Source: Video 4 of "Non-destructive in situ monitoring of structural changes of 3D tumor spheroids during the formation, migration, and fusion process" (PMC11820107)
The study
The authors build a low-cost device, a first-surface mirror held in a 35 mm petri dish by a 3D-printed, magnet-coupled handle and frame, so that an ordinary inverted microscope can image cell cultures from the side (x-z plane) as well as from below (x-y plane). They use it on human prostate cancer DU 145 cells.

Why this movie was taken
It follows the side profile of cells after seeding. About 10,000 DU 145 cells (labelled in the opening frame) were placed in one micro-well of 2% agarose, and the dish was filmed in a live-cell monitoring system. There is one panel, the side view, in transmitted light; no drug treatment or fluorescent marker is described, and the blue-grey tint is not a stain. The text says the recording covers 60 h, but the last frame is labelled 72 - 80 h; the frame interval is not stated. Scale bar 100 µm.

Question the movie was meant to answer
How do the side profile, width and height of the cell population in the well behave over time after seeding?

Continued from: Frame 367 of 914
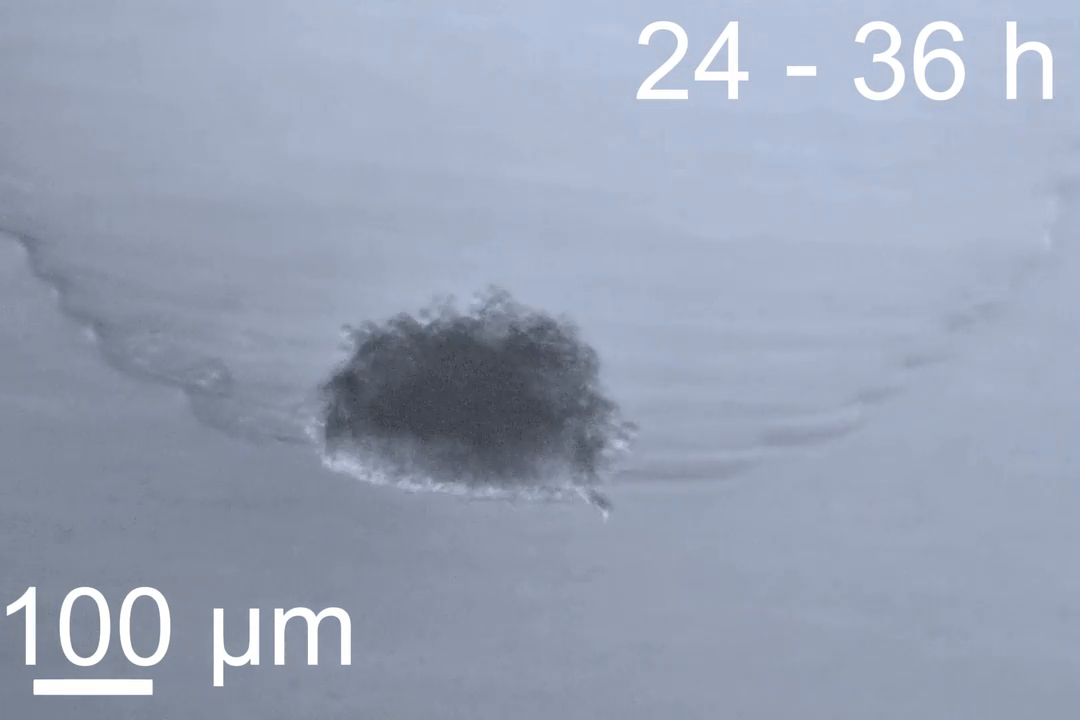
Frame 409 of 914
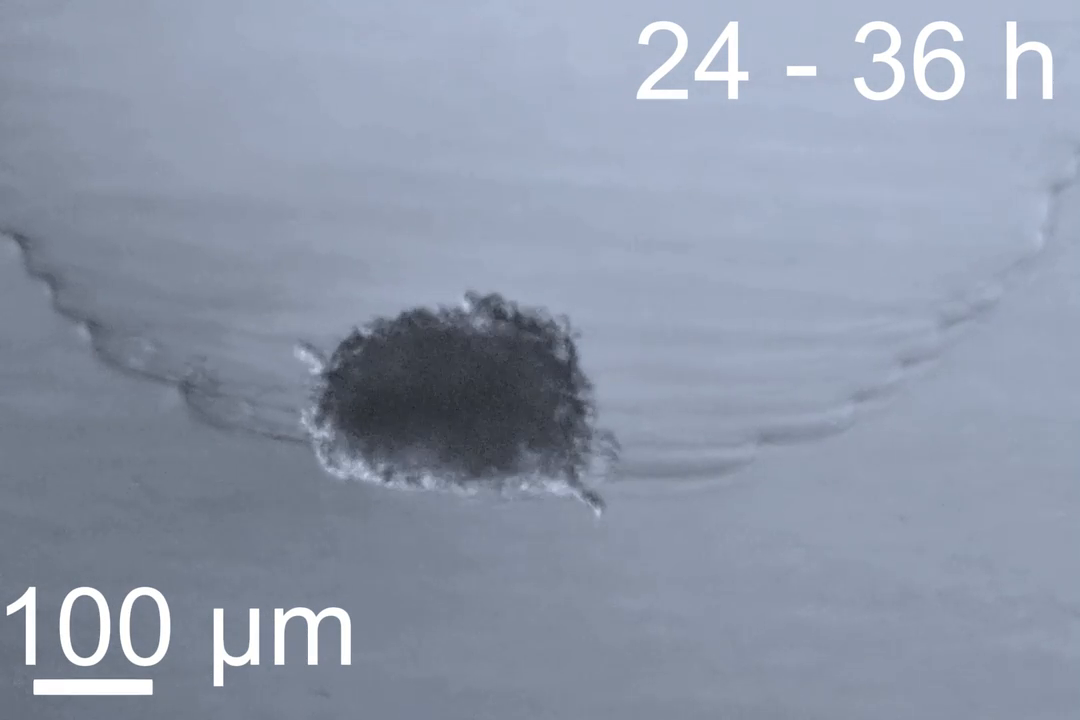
The DU 145 aggregate keeps a cohesive core while small groups of cells continue to loosen and regroup at its surface. Peak height stays near 170-180 µm and width, including loose clumps, near 270 µm, so there is still no net growth. The flank away from the wall cluster steepens and its attached clump reaches less far, perhaps through local contraction or rearrangement, although sharper focus explains part of the narrower outline.

On the opposite shoulder, a bright bump appears and gradually extends into a stalk about 20 µm long, only one or two cell diameters. It is probably a few weakly cadherin-bound cells being displaced outward; extrusion of dying cells or division remains possible. The crest again shifts between lobes and peaks without rising overall.

With better focus, the pale base resolves into granular, probably rounded cells, confirming that its earlier smoothness was optical. The tail persists, and the wall cluster stays separate but is less distinct, so its cohesion cannot be judged.

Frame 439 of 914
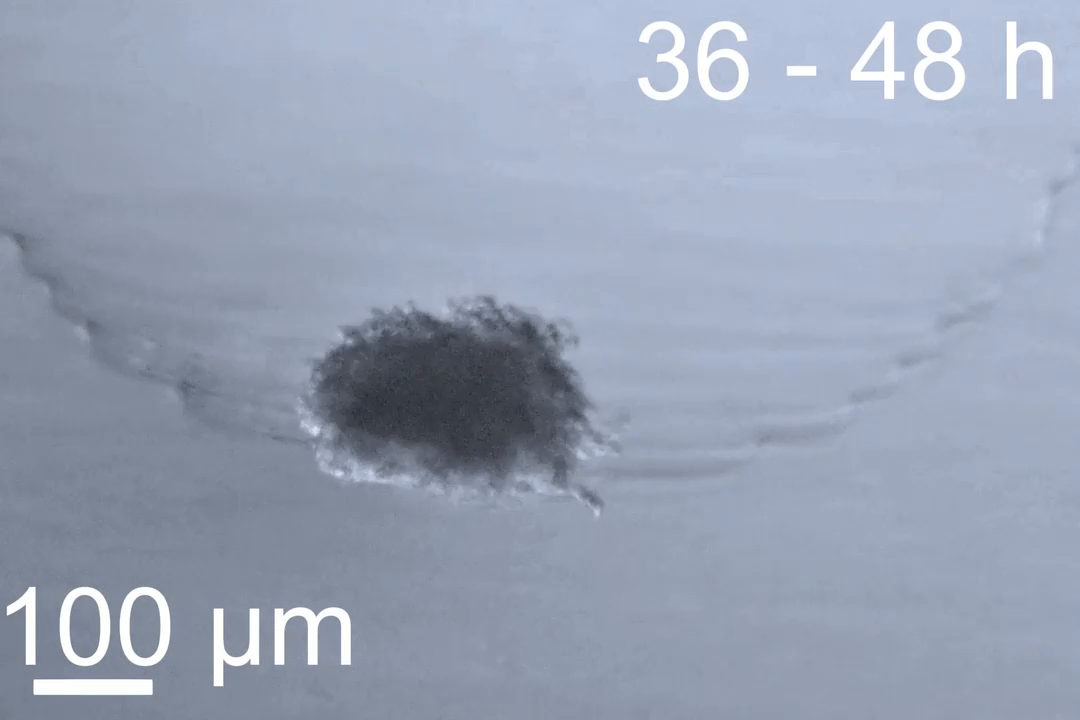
The DU 145 aggregate keeps its size while taking back one loose outgrowth and roughening elsewhere, as the recording passes into 36-48 h. The stalk on the shoulder facing the wall cluster first shortens into a rounded bump, then becomes a low nub and finally merges with the flank. Its cells were therefore probably still cadherin-bound and drawn in by cortical tension. This weakens my earlier suggestion of extrusion, although toppling or detachment out of view remains possible.

The crest breaks from one rounded clump into several ragged peaks, and late on a small clump projects from the opposite shoulder. Peak height stays near 165-175 µm and the main body near 235-240 µm wide, so surface cells are rearranging without measurable net growth. Proliferation balanced by death or tighter packing would look the same.

The rim also appears more porous and the core paler, but the illumination changes at the segment join, so loosening is not established. The tail beneath the far flank stays put.

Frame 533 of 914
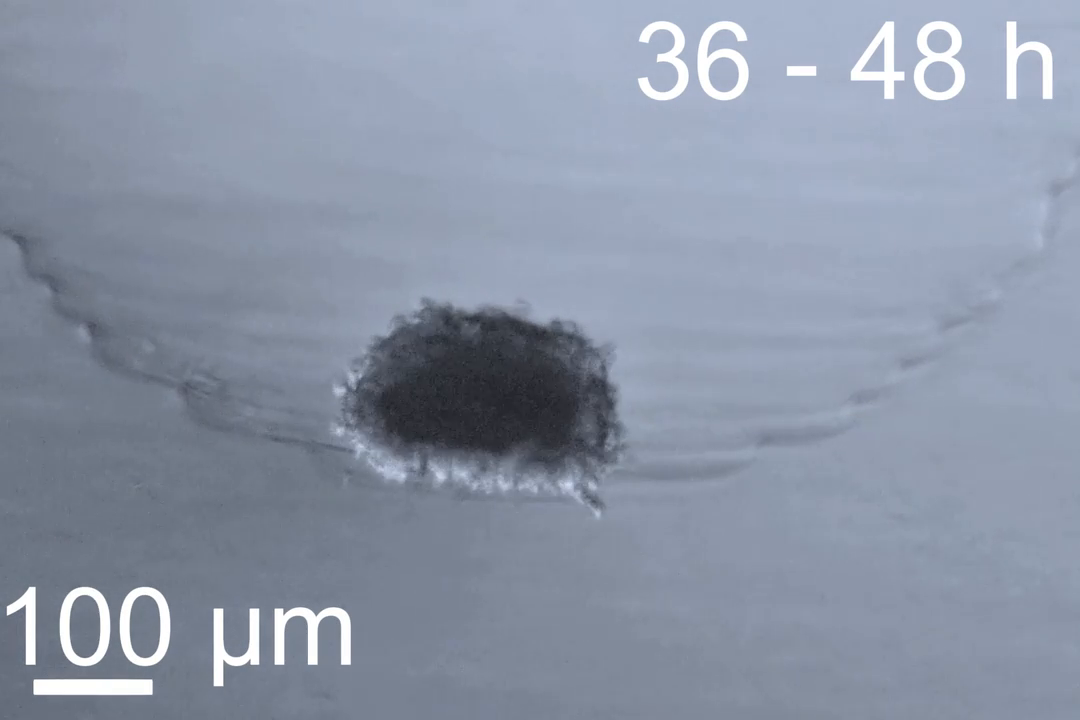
The DU 145 aggregate is moving as one cohesive body, with almost no change in size. After little movement at first, it shifts steadily about 25-30 µm away from the wall cluster, uncovering bare agarose behind it while the well floor stays put. Both flanks advance together, leaving the main body near 240 µm wide and about 165 µm high, so neither growth nor contraction is evident. Sliding toward the middle of the concave well over weakly gripped agarose is a plausible cause; uneven contraction could contribute. Simple rolling fits less well, because the highest part of the crest ends nearer the trailing shoulder.

The trailing lower edge rounds up, while the far flank steepens and engulfs or obscures its small loose clump. The tail stays fixed as the body passes over it, so it is probably not a firm part of the aggregate. Bright granular cells still fringe the base and rim. The core looks darker inside a paler shell, but thickness or focus could explain this; it does not demonstrate necrosis.

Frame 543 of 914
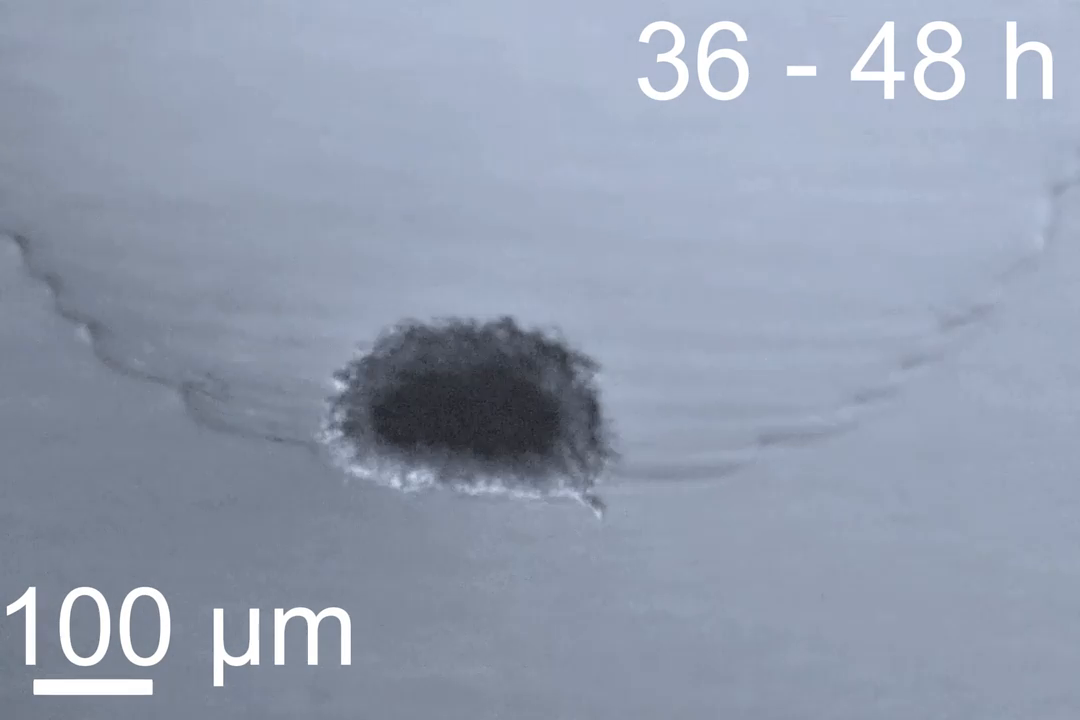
The DU 145 aggregate settles slightly and drifts back toward the wall cluster, still as one cohesive body. Both flanks recede together by about 10 µm while the well and tail stay nearly fixed, and width remains near 240 µm. The crest on the shoulder facing the wall cluster subsides, leaving a flatter, more central top and a peak height of roughly 150-155 µm. Surface cells probably rearrange under cortical tension and gravity, although slight pivoting or a changed viewing plane could also lower the outline; growth is not evident.

This reversal partly retraces the earlier movement, so simple sliding toward the middle of the well, which I favoured, no longer explains it alone. Weak anchorage combined with uneven contraction is more plausible.

One frame early in this interval, with a smaller outline and a nearly black core, is an image misplaced from another part of the recording, so it reports no change in the tissue. The dark core inside a paler shell persists on either side of it. Dark centres in DU 145 spheroids have been read elsewhere as quiescent or necrotic cells [PMC10419262], but a longer light path through the thickest tissue would look the same here. The rim stays granular, so compaction remains incomplete.

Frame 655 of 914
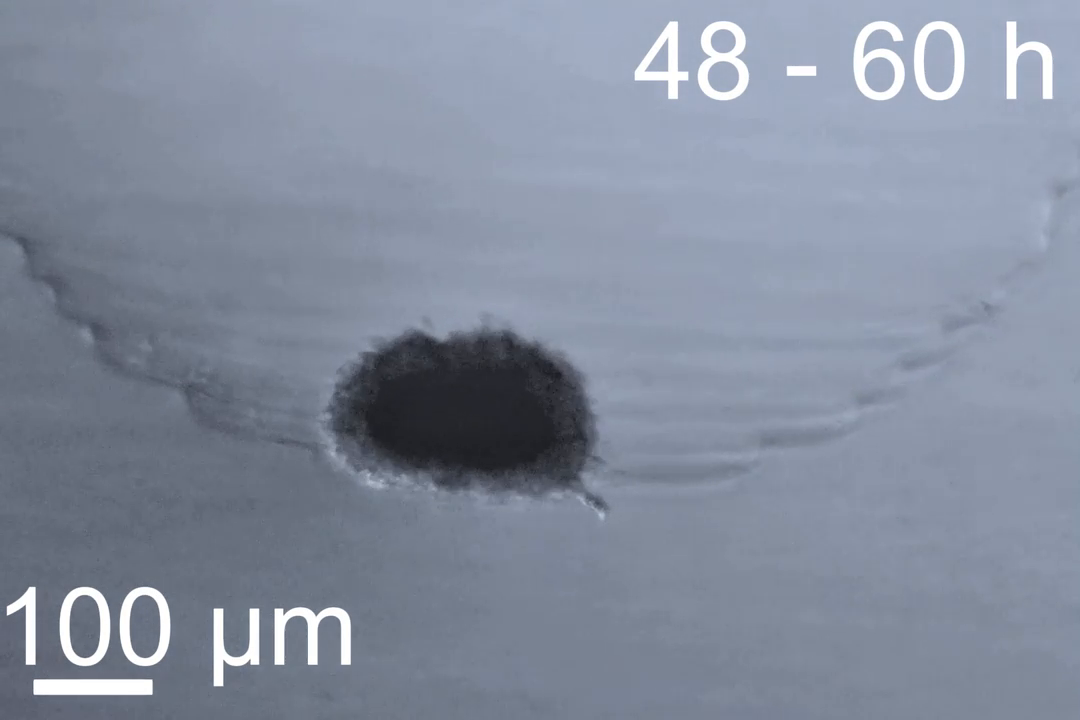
The DU 145 aggregate tightens slightly into a smoother, more oval body while still shifting back and forth over the agarose. Around the passage into 48-60 h, the flank facing the wall cluster draws inward by about 15-20 µm, then returns. The opposite flank retreats mainly late, clearing the tail, which stays fixed and so remains a poor candidate for a firm anchor. This second back-and-forth suits uneven contraction of a weakly held body better than one-way sliding.

Width falls from about 240 to 225 µm and height from 150-155 to about 140 µm. Because both dimensions decrease, slow compaction or loss of cells fits better than simple redistribution, although hidden changes in depth and the segment join limit confidence. Loose cells along the flanks are less prominent, perhaps drawn in by cadherin adhesion and cortical tension, but the crest gains a shallow notch and small tufts. The core appears larger and darker, compatible with denser packing, but illumination also dims, so necrosis cannot be inferred.

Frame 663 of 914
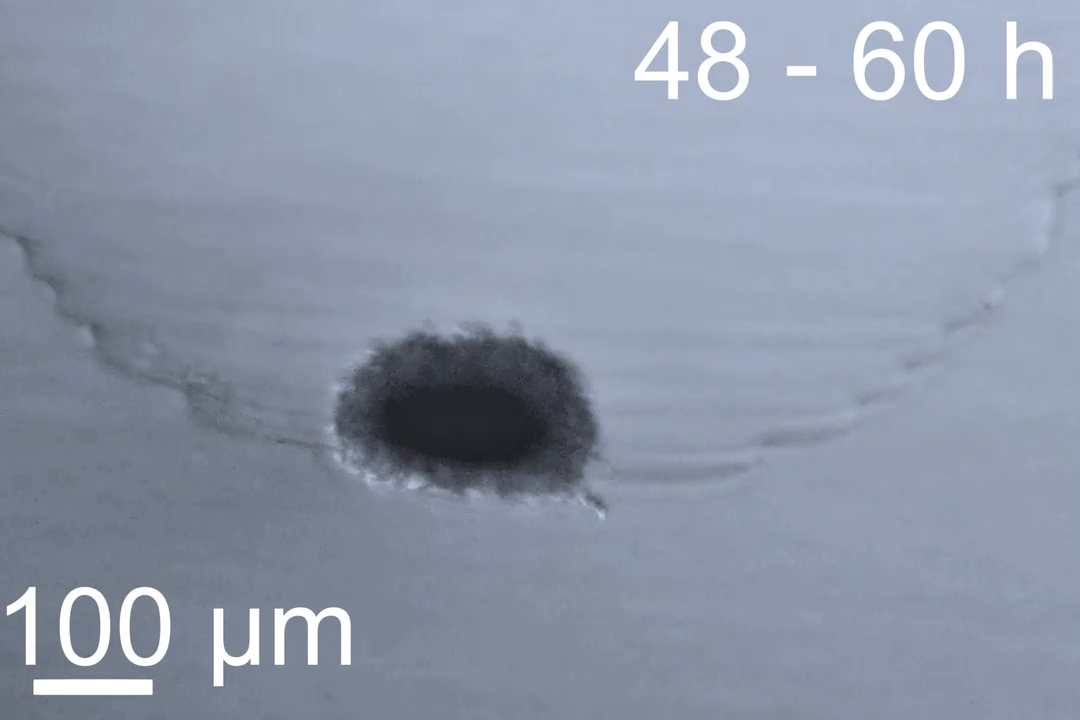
The DU 145 aggregate stays essentially unchanged in form, about 220-225 µm wide and 135-140 µm high, so this short interval shows neither further compaction nor growth. Cell-cell adhesion and cortical tension probably still balance the resistance of packed cells.

The core shrinks within a frame or two while the outline holds, too fast for tissue remodelling. The size of the dark area therefore follows focus and illumination at least in part, which weakens denser packing as the reason it looked larger before.

A single frame that shows sharply outlined rim cells and no tail is misplaced from another part of the recording. It cannot be used to judge the surface or the depth of the tail here. In the true sequence the rim is soft but still finely granular, so how well the surface is sealed stays open.

The shallow crest notch gives way to a flatter, finely tufted top, perhaps through small shifts of loosely bound surface cells, but the focus jump makes this uncertain.

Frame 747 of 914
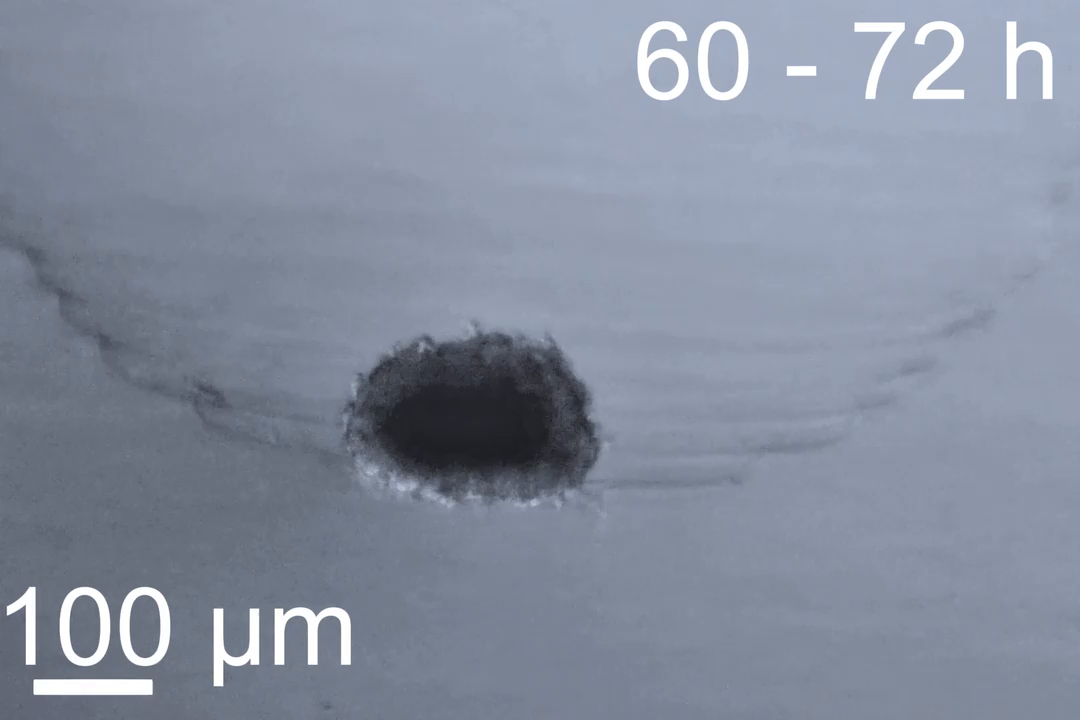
The DU 145 aggregate is holding a mechanical steady state into 60-72 h: it changes outline slightly but does not measurably grow or contract. Early on, the shoulder facing the wall cluster slopes down and the highest point moves toward the middle and far side, turning the flat-topped oval into a low, lopsided dome. Width remains near 220 µm and height near 140-145 µm. Small rearrangements of cadherin-bound cells under cortical tension, or slight pivoting, could explain this; proliferation offset by cell loss remains possible.

The dome then persists with little movement, so the earlier back-and-forth motion has subsided here. A late focus change resolves bright, rounded cells along the base and tufts across the crest, and hides the tail. The apparent narrowing to about 210 µm accompanies that jump, so it is not evidence of compaction. The surface is still unsealed after more than 60 h, suggesting that these cells cohere without forming a smooth, tightly compacted spheroid. Wall cluster cells remain stranded.

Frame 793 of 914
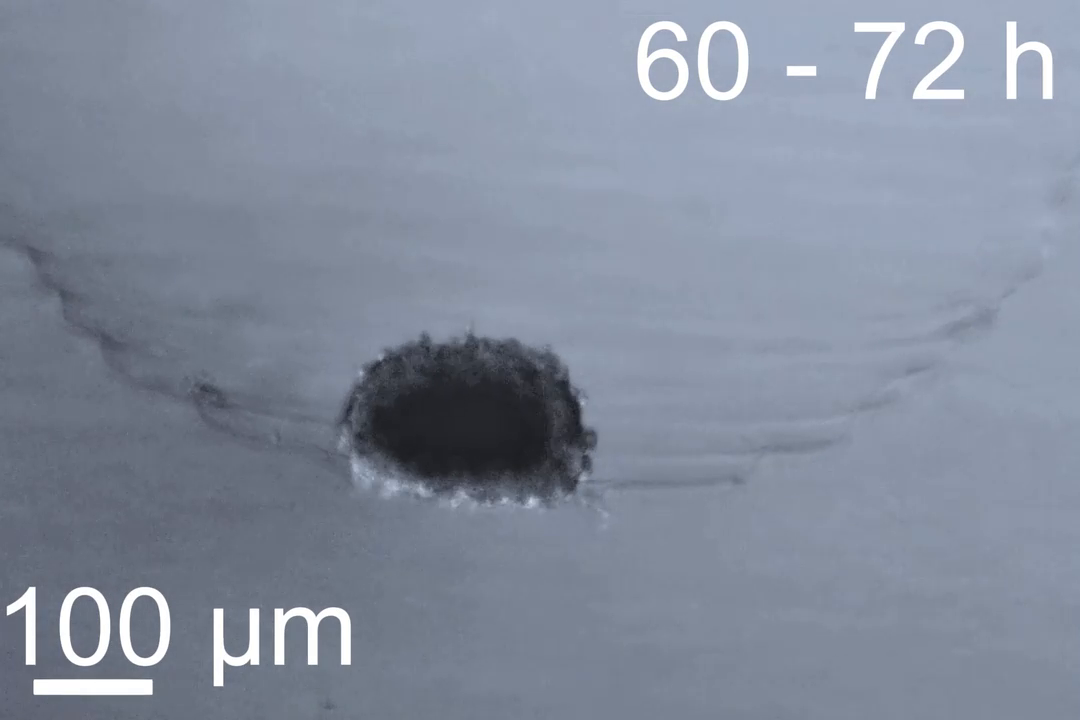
The DU 145 aggregate keeps its low dome but becomes very slightly smaller, while its outermost cells keep rearranging. Width slips from about 215-220 to 210 µm, mainly as the flank away from the wall cluster edges inward, and height eases by about 3-4 µm; the floor stays within about 1 µm. This is too gradual to be the focus jump seen before, though smaller focus changes limit confidence. Slow tightening under cortical tension or gradual loss of cells could explain it; cell division is not adding visible size unless loss, tighter packing or growth in depth hides it.

On the crest, tufts one or two cells wide appear, flatten and reappear elsewhere without building into a lobe, and small rounded nubs stand out on the flank away from the wall cluster. These are probably weakly bound cells shifting position; blebbing or extrusion of dying cells could look the same. The core's dark area enlarges and shrinks with focus inside an almost unchanged outline, so it still cannot indicate necrosis. The wall cluster stays stranded.

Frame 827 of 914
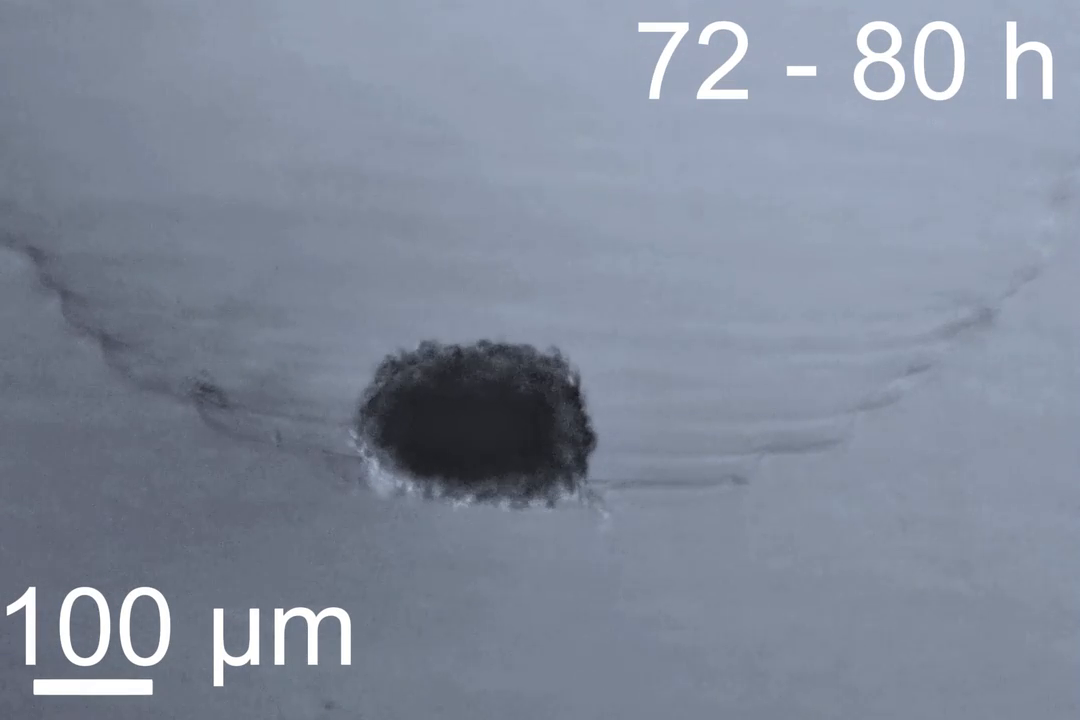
The DU 145 aggregate stays nearly steady through most of the rest of 60-72 h, then begins to shift and narrow as 72-80 h opens. At first both flanks drift only a few micrometres toward the wall cluster, with width near 210 µm, while the crest lowers by about 3-5 µm, mainly as upright tufts flatten. Tufts re-form briefly on the shoulder facing the wall cluster, and nubs on the far flank become less distinct, as expected if weakly bound surface cells shift over a cohesive core.

The motion then reverses. The flank facing the wall cluster draws in by about 14 µm over a few frames, starting before the label changes, while the opposite flank moves outward by about 7-8 µm and the floor does not move at all. The body is therefore partly displaced away from the wall cluster and partly narrowed, to about 200 µm. Because the movement runs smoothly across the join between segments, it is real and not a break in the record. Local contraction on the wall-cluster side with weak anchorage could do this; cell loss could contribute to the narrowing, and bright granular cells remain at that lower edge. Net growth is still not visible, and the wall cluster remains stranded.

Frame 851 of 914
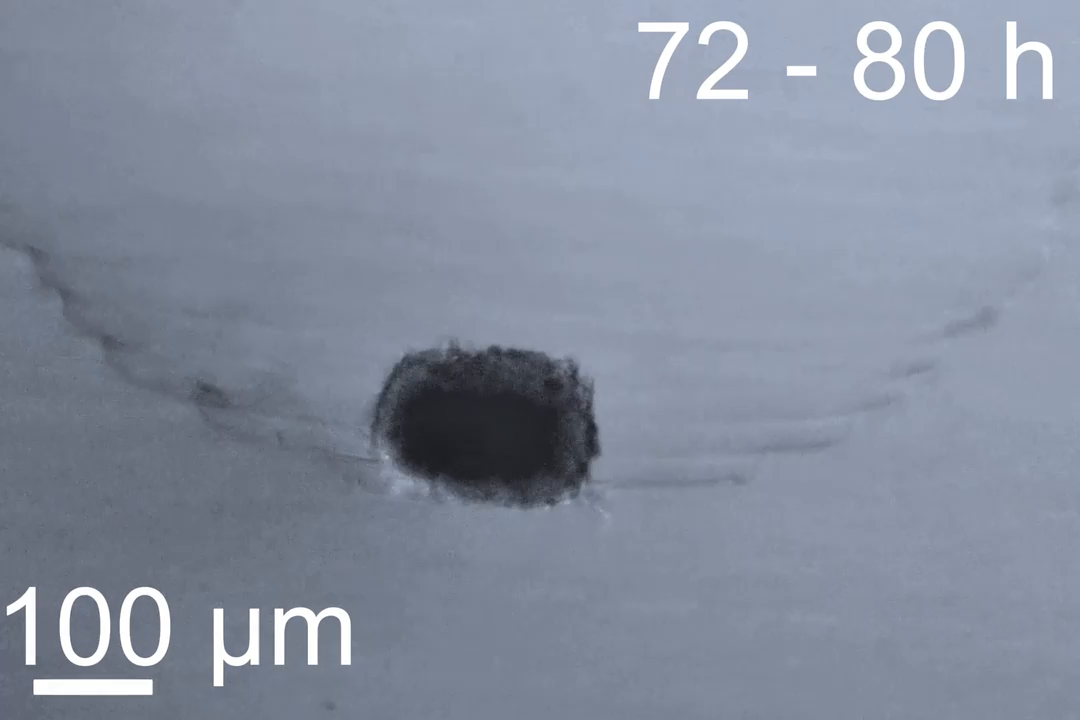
The DU 145 aggregate is still tightening slowly on one side. The flank facing the wall cluster draws in by a further 10-12 µm, mostly early and then more slowly, while the opposite flank creeps outward by only a few micrometres and the floor landmarks stay put. Width falls from about 200 to 190 µm with height near 140 µm. This gradual retreat continues the inward movement that began around the start of this segment, so it is one sustained change.

Local actomyosin contraction among cadherin-bound cells is a likely cause; cell loss, slight pivoting or redistribution in depth could contribute. Bright granular cells at the retreating lower edge become less prominent, perhaps drawn in or hidden. One small tuft rises on the crest and persists, so the surface is still unsealed. The core's late shrinkage accompanies a brightness change and is optical. The wall cluster stays stranded.

